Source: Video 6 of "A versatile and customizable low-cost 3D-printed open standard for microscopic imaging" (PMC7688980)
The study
The authors build microscopes from low-cost 3D-printed cubes (UC2) and test them on several samples, including living cells filmed over hours to days with a small inverted bright-field microscope and a Raspberry Pi camera.

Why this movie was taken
To try the microscope on living cells over a long period. The supplement describes Video 6 as MDCK cells (a dog kidney epithelial line) in a 35 mm petri dish, filmed overnight (8 h) at room temperature during a workshop in Oslo. The cell identity is unsure: another supplementary note cites a Video 6 for human monocyte-derived macrophages at times beyond 8 h, and the sparse cells in these frames could fit that. Single panel, transmitted light, greyscale appearance; no fluorescent marker is described for it. No clock or scale bar is visible in the first and last frames, and the frame interval is not stated for this movie. Many frames are repeats (about 419 distinct of 942).

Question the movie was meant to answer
What can be seen of the cells' shape, position and behaviour over a long recording with this microscope, and how steady are focus and field of view?

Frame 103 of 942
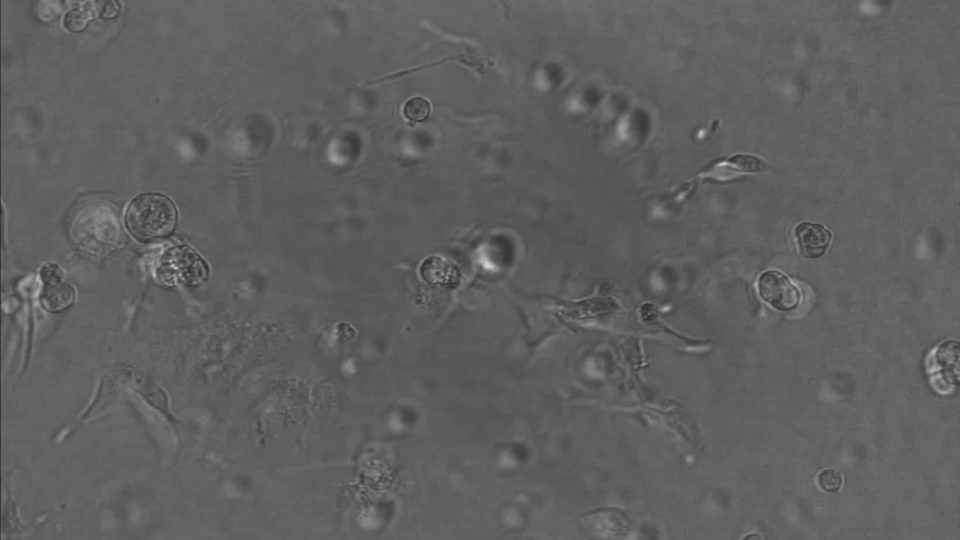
This is a sparse culture of living MDCK cells, kept at room temperature according to the movie's opening title and seen without label because cell bodies, granules and edges refract light differently from the medium. Such cells normally grip the dish through integrin-based adhesions, push out thin lamellae by actin polymerization and pull in their rears with myosin. The recording tests how shape and position change over hours. Cooling is known to slow crawling in other mammalian cells; in T cells it nearly stops at 26 °C unless they have adapted to cold (PMC13147160).

At this point the population is mixed. Several cells are attached and polarized: in the centre, a spread cell with a granular body sends long, tapering processes across the dish, and others nearby are spindle-shaped or forked. Two very flat, granular patches at lower left may be thinly spread cells or the remains of dead ones. Other cells are round with sharp outlines and coarse granules or vacuoles, which fits weak or not yet formed attachment, dying or, less likely for so many, mitosis. The blurred spheres lie out of the focal plane, probably cells or debris floating above the dish.

No cobblestone sheet or tight colony is present, as MDCK cells typically form through E-cadherin junctions. Low density and stress could explain this, although the solitary, varied shapes would also fit macrophages. One frame cannot show which cells are motile or alive.

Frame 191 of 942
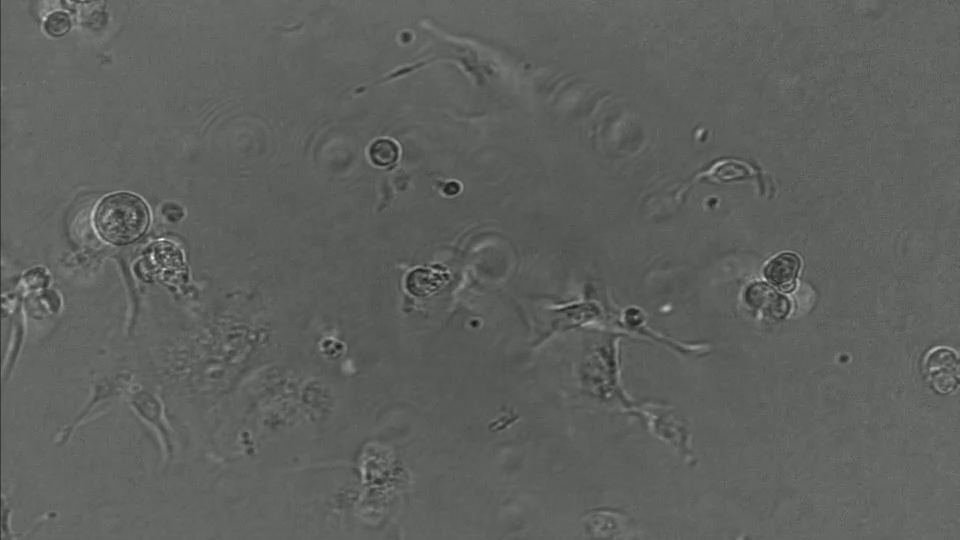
The spread cells hold their grip on the dish while the rounded ones are carried along. The large round cell on the left, the smooth one below the upper spindle cell and the lobed one on the right all shift in roughly the same direction, as does a granular fragment beside the central cell. That shared direction suggests passive drift in the medium of weakly attached or dead cells, rather than crawling. The lobed cell ends up against a rounded doublet, probably by chance rather than by forming a junction. The doublet changes too: its smooth common outline breaks up as a cleft deepens between its two halves, which could be two adjoining cells settling apart or a pair left by an earlier division.

The central cell's long processes keep their anchor points, so its adhesions persist. The spindle cell at upper right remodels slowly into an arched body; a forked process appears late at its far end, probably a new protrusion, though a drifting strand is possible. Sharper cell bodies elsewhere mostly reflect a focus change.

One correction: several blurred spheres stay put while loose cells drift, so they are probably fixed objects in another plane, not floating ones.

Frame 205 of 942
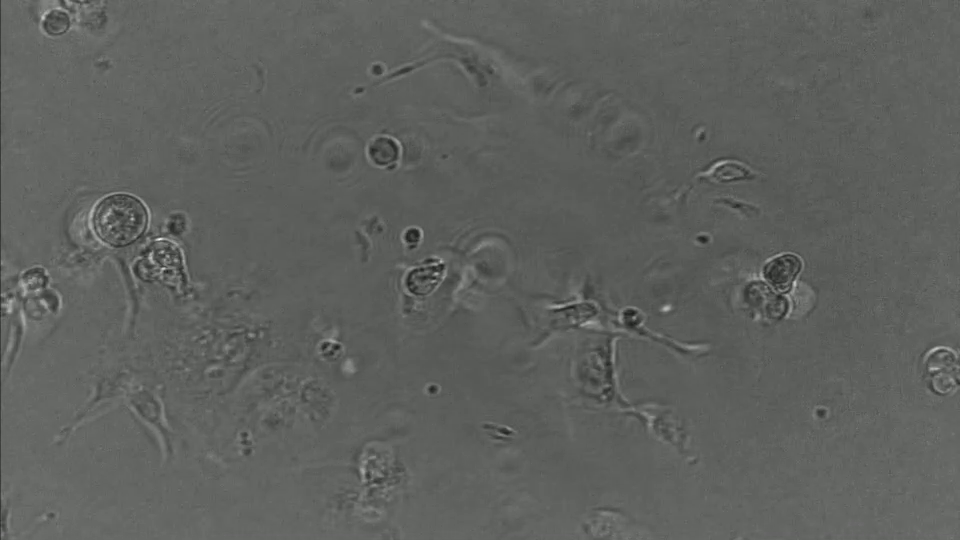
The spread cells keep their grip and shape, while small loose material moves past them. The central cell's long processes end at the same points as before, and the upper spindle cell keeps its tapering arm, so their adhesions persist without visible crawling. The large round cell and the rounded doublet barely move either, so they are probably tethered to the dish at least weakly for now. One half of the doublet begins to lose its sharp, refractile rim, as a rounded cell would if it started to flatten.

One correction: the forked "protrusion" at the far end of the right-hand spindle cell was most likely a drifting strand, since it slides along the cell's end, separates and lies free beneath it, leaving the cell body intact. Dark particles and the fragment below the smooth round cell travel in much the same direction, which favours slow flow in the medium over active motility. No uptake of particles is visible. A brief loss of focus blurs every cell, then passes without lasting shape change in the spread cells.

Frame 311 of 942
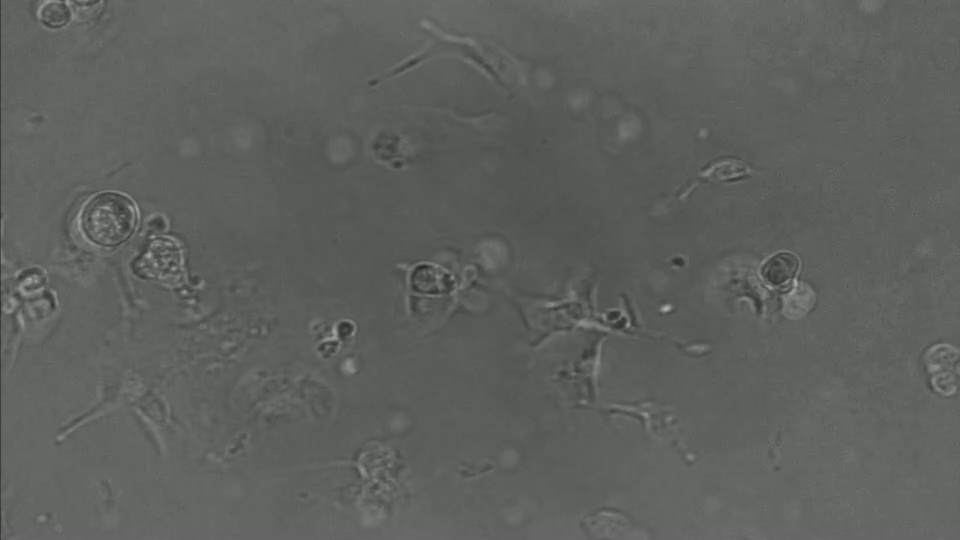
Two rounded cells appear to attach and flatten. The smooth cell below the upper spindle cell and the doublet beside the lobed cell lose their sharp, refractile outlines early in this interval and become low, granular discs. The doublet's disc then grows wider than the pair it came from, and by the middle of the interval a short concave edge forms along its free side and persists. A dead cell that had burst would not be expected to enlarge and form such an edge; in other spread cells, concave edges are lined by contractile actin arcs between adhesions (PMC8391736). Spreading is therefore likelier than membrane rupture for the doublet, and probably for the smooth cell too, though a gradual focus change also lowers contrast. The lobed cell stays round and crisp.

The upper spindle cell's arm, stationary until now, starts to shorten late in the interval as its tip slides toward the body, consistent with an adhesion giving way under actomyosin tension.

The loose strand drifts from the right-hand spindle cell to the central cell and lodges beside its small round body, while another dark particle stops against a granular fragment. Both remain there, so sticky surfaces are trapping passing debris. No engulfment follows. The central cell's right process thins along its shaft while its tip holds; defocus could explain this.

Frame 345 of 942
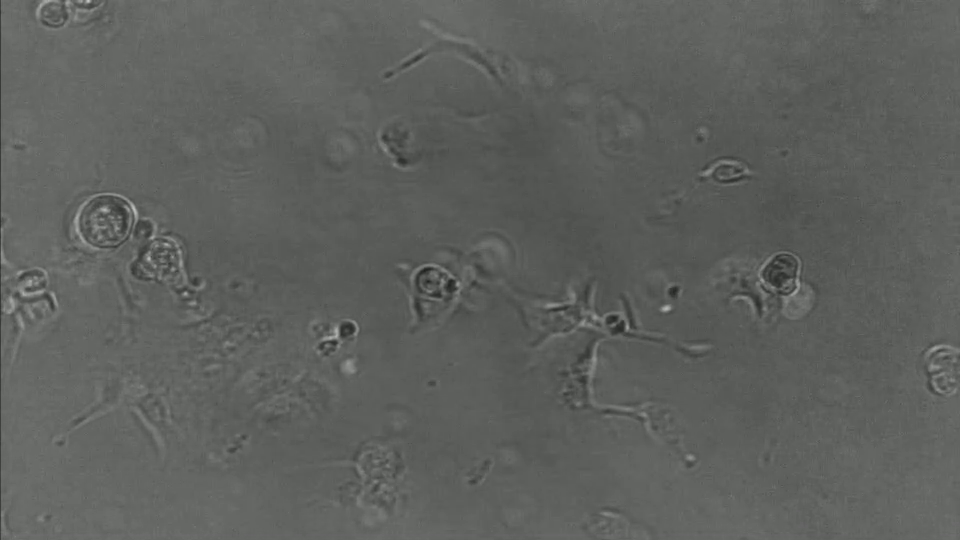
The upper spindle cell pulls in one arm: its tip moves toward the body quickly at first, then more slowly, while the rest of the cell keeps its place. Release of the tip adhesion followed by actomyosin contraction would explain this, although partial detachment under tension is also possible. The right-hand spindle cell is left with only a faint trace where its tail was; retraction is possible, but the tail fades during a focus shift.

That same shift brings back a continuous right process on the central cell, with its tip unmoved, so its thinning was most likely defocus. The process remains anchored.

The former doublet keeps its low, granular profile, and its concave edge becomes clearer, as expected of a spread cell under tension. The cell below the upper spindle cell also gains structure, with a smooth straight edge forming along one side next to its dark granule. Its earlier loss of outline therefore fits attachment better than death. The vacuolated cell left of centre keeps a rounded body above a flattened skirt that narrows from a broad block to a triangle, so one side of its attached area is being drawn in. No division or engulfment is visible.

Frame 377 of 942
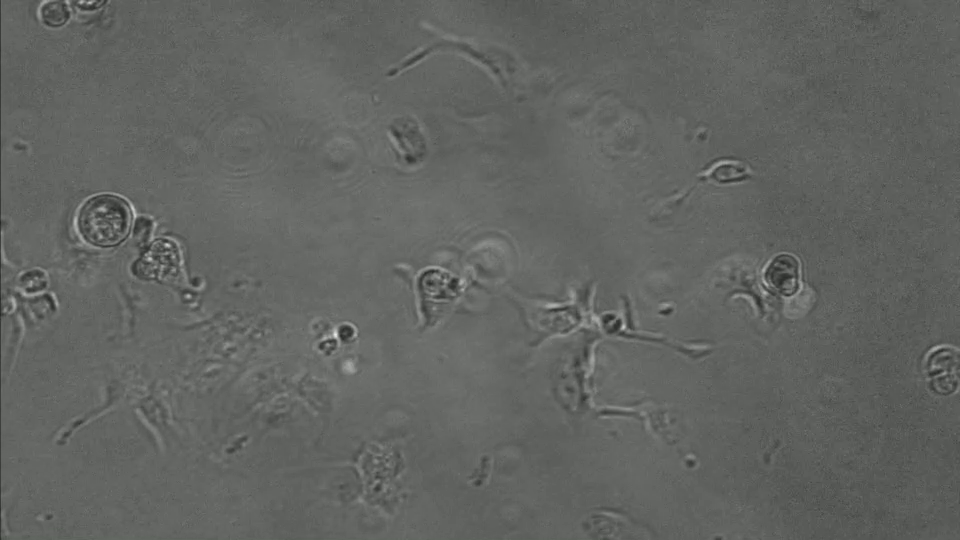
The attached cells mostly hold position, and the right-hand spindle cell proves still anchored: its tapered tail returns in its old place as focus shifts. My earlier suggestion that this tail had retracted was therefore probably wrong. The upper spindle cell's arm shortens only a little now, so its withdrawal has slowed.

The cell beneath it changes more. It broadens from a small granular mass into an oval, keeps a ridge along one side, and its centre shifts slightly toward the right-hand spindle cell. A cell that has just attached would spread and polarize in this way, with the straight ridge as a tensed margin; swelling or tilting is less likely because the same edge persists and lengthens. The central cell's lower body becomes smoother and more oval while its processes keep their anchors; cytoplasmic redistribution is possible, but defocus confounds it.

A dark particle below the vacuolated cell drifts away early on, consistent with continuing flow. The trapped strand remains outside the central cell, with no visible engulfment.

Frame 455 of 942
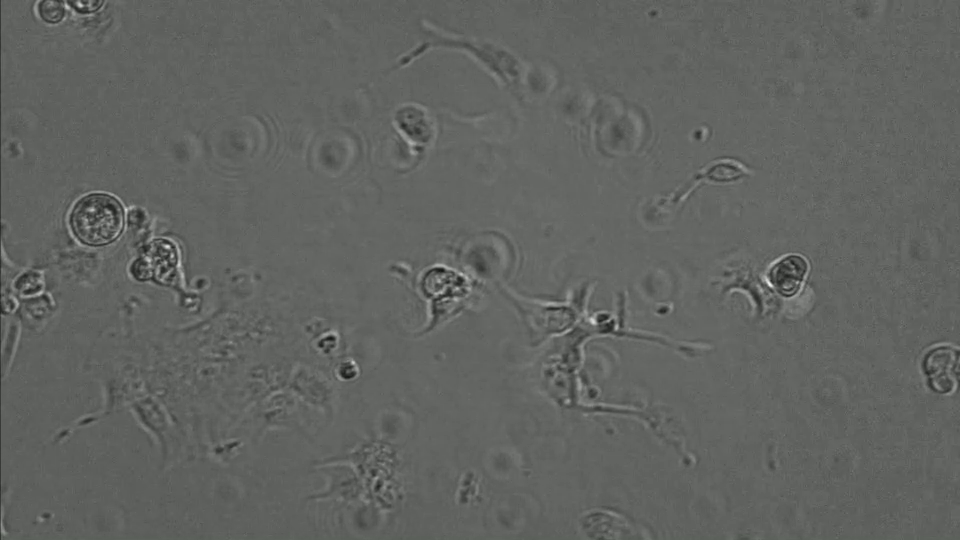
The upper spindle cell keeps pulling in its arm: the tip creeps toward the body and leaves a faint trail, possibly a retraction fibre, while the body looks broader and less arched. Slow adhesion release under actomyosin tension would fit.

The cell beneath it gathers its granular contents into a rounder mass with a dark granule at its lower end and a straight, sharp edge on the side away from the right-hand spindle cell. It also shifts slightly toward the upper spindle cell. It does not return to the crisp sphere it was before attachment, so this looks like a spread cell rearranging its attachments, although tilting cannot be excluded.

The small round body pressed against the granular fragment moves away midway, within a short part of the interval, then rests just beyond it. Its capture was therefore reversible, and it could be debris or a detached dying cell.

The vacuolated cell's skirt narrows into a pointed tail as its margin draws in, consistent with rear retraction. The central cell's lower body shifts gradually toward that cell while both long processes keep their tips, so the body is moving between persistent anchors. Rounded inclusions, perhaps vacuoles, become clearer inside it, and spikes appear around the lowest granular patch, but sharper focus may explain both.

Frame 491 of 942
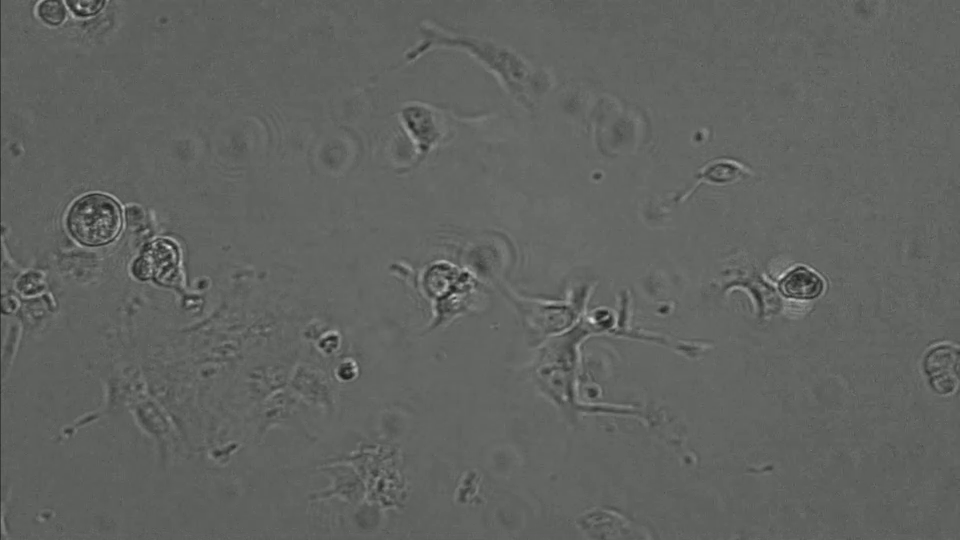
The lobed cell at right swings around the side where it touches its flattened neighbour. From early in the interval its long axis turns clockwise from upright to nearly horizontal, by about 60 degrees or more, and it ends as a compact, angular body. A drifting particle meanwhile crosses the upper field down and away from that side, so simple carriage by flow fits poorly. A weakly adherent cell pivoting on a local tether is more likely, though slow shape change by its own cortex could contribute. The pale discs seen on both sides of it were already there early in the recording, so they are probably fixed objects in another plane, not pieces of the doublet.

The cell beneath the upper spindle cell tapers into a wedge with a thin lower tail and moves a little further toward the right-hand spindle cell. This fits polarization from retained attachments, although focus may contribute. The faint line ahead of it is a strand on the dish, present before the cell arrived, not one of its processes.

The upper spindle cell's arm tip creeps further inward while its body broadens at the opposite end, consistent with slow crawling. The central cell's anchors hold.

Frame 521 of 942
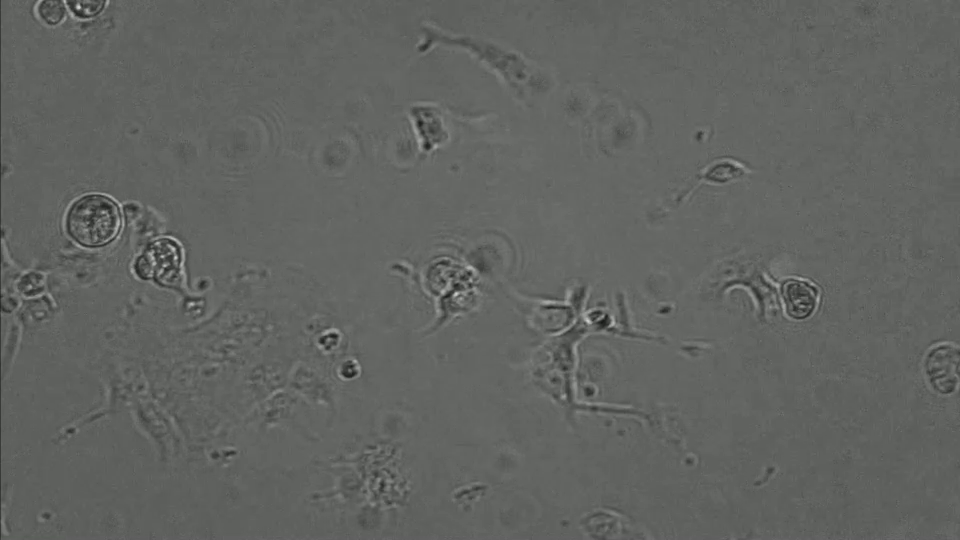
The lobed cell continues its swing in the same direction, passing beyond horizontal in one quick step at the start and then turning only slightly, while its side against the flattened neighbour keeps contact. A step this abrupt fits a weakly held cell tipping over on a tether better than crawling. A loose fragment below the central cell also turns early, and the image briefly softens, so a disturbance of the medium or dish may have moved both.

The cell beneath the upper spindle cell loses its thin lower tail over the interval and becomes a blunt, compact body with a dark granule at its lower end. Tail release and retraction is likely, although focus affects such thin structures. Its body continues to edge toward the right-hand spindle cell, so it is travelling slowly as its outline changes.

The upper spindle cell's arm shortens to a stub and the trail beyond its tip fades, consistent with continued rear retraction. The central cell's right process looks broken near its unmoved tip, but earlier defocus produced the same look, so I would not infer severing.

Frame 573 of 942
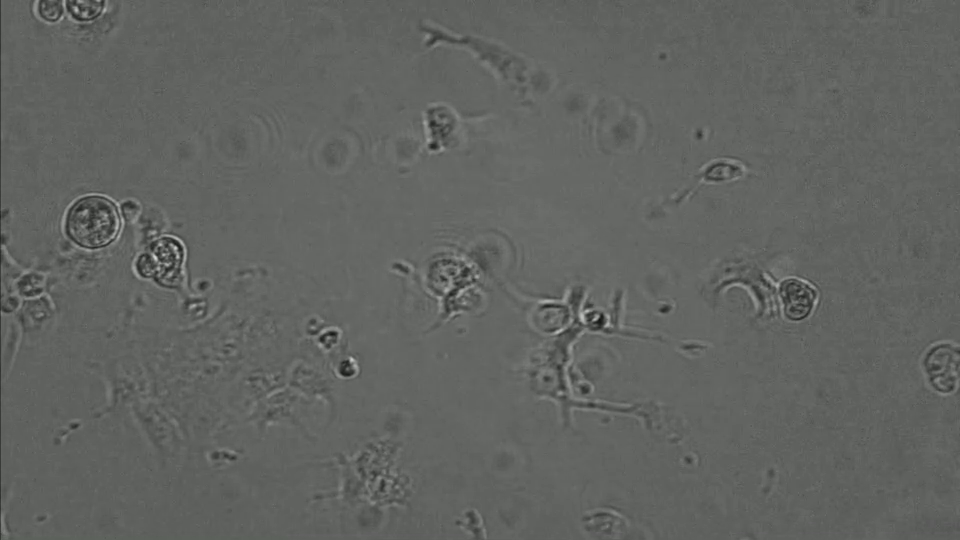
The cell beneath the upper spindle cell is crawling toward the right-hand spindle cell. Its body moves steadily until it reaches a faint strand that was already lying on the dish, and it ends rounder, with the dark granule still at its lower rear. Its straight rear edge leads this end of the cell forward without rocking, and small fixed spots mark the places its corners have left. Protrusion and adhesion at the front with contraction at the rear would explain this. The strand could offer a grip, but the travel began before contact, so the strand did not start it.

The upper spindle cell's forked tip barely moves, so its retraction has nearly paused. The lobed cell changes angle little, suggesting that its tether has settled.

The central cell's right process again looks nearly continuous, and its tip is unmoved, which supports defocus rather than severing. In the granular cell beside the large round one, a round lobe becomes distinct; blebbing or sharper focus could explain it.

Early on, two loose fragments below turn upright and a drifting particle lodges beside the small dark bodies, so flow continues. No engulfment is visible.

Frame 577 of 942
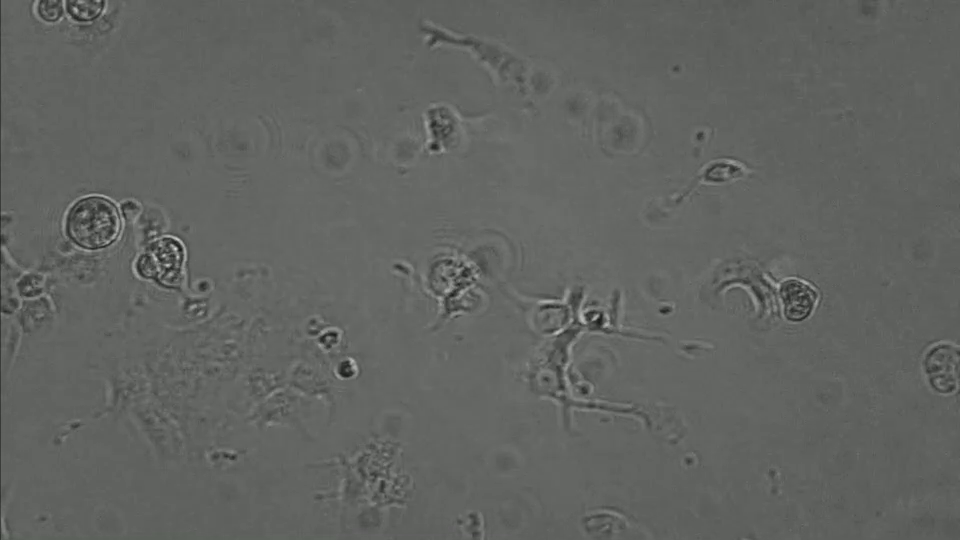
The cells do essentially nothing new here. For a moment they are lit from one side, which gives them dark and bright flanks and seems to reshape several of them, but normal lighting brings back nearly the same outlines, so this is optical rather than a contraction or rounding response. The upper spindle cell's forked tip, the cell beneath it against its strand, and the central cell's long processes all keep their places, so their adhesions hold. The lobed cell also keeps its angle against its flattened neighbour, which fits a settled tether.

The granular cell beside the large round one no longer shows its round lobe as a distinct sphere. Bleb retraction is possible, but with so little time and changed optics, a contrast effect is just as plausible, which weakens my earlier suggestion of blebbing.

A small dark particle in the upper right shifts slightly and a loose fragment at lower right changes shape or turns, so unattached material remains mobile around the anchored cells.

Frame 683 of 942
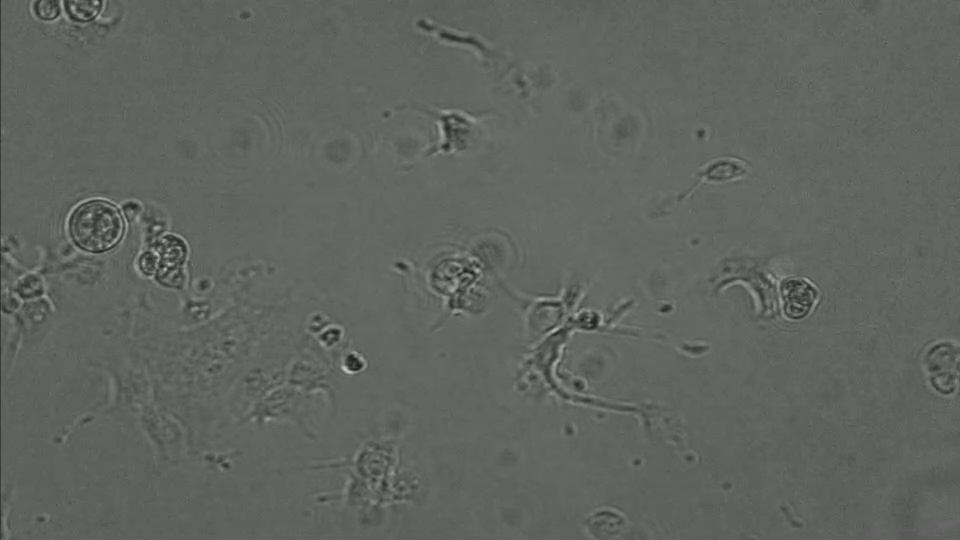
The cell beneath the upper spindle cell keeps crawling toward the right-hand spindle cell. Its body moves onto the strand on the dish and becomes angular, and two thin tails grow at its rear, each leading back toward a small fixed spot where the cell stood earlier. The tails lengthen because the body leaves its old adhesions behind, so they are probably retraction fibres, while a smooth pale rim at the front fits a lamella. Sustained travel of this kind makes rolling or rocking unlikely.

The central cell's lower body becomes narrower and more arched as it shifts further toward the vacuolated cell, its short downward spike disappears, and an upright spike beside the small round body tilts sideways. The long right process keeps its anchor, so shorter attachments may be giving way, although focus changes too. The upper spindle cell absorbs the stub of its withdrawn arm, so the fork disappears, and its remaining process thins and begins to pinch off a bead at the tip. The lowest granular patch develops a concave margin that moves slowly away from two fixed tails, which suggests a further cell crawling.

A particle drifts steadily past the right-hand spindle cell and its tail without being caught, so flow continues, with no sign of uptake. The lobed cell barely turns, which fits a settled tether.

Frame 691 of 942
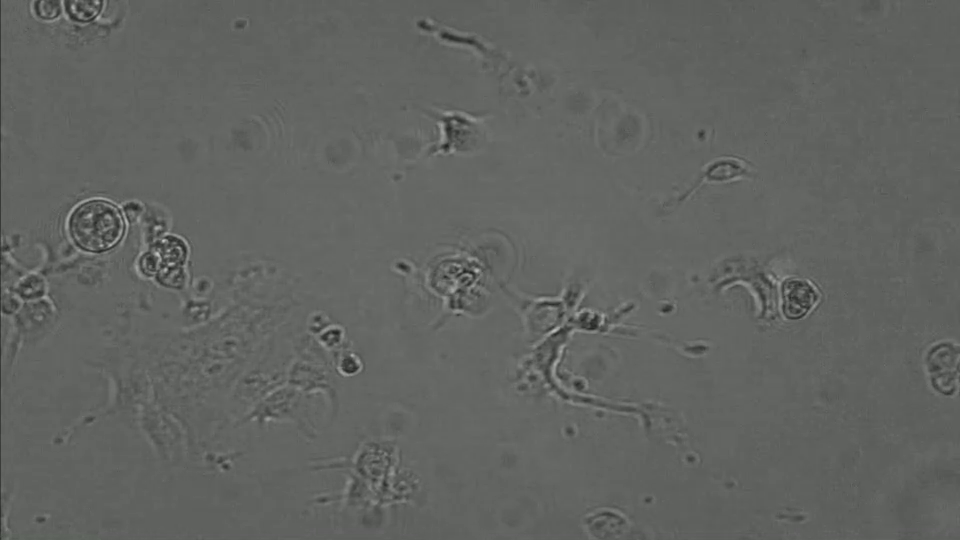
The attached cells pause or move too little to detect in this short interval. The cell beneath the upper spindle cell keeps its angular body and two rear tails in place; at its slow crawling pace, little travel would be expected to show here. The central cell's long processes and the lobed cell's contact also hold.

Loose material is more active. A small dark particle moves from near the end of the crawling cell's upper rear tail, behind the cell, past the fixed spot beyond its lower rear tail, and continues away. The lower tail looks slightly fainter, which is probably a contrast change rather than retraction. The cell neither holds nor engulfs the particle. Another particle below the central cell travels in a similar direction, and a fragment at lower right turns late, consistent with continuing flow.

The small refractile body beside the lower-left granular patch shifts slightly and loses its bright flank late, probably by tilting or a focus change.

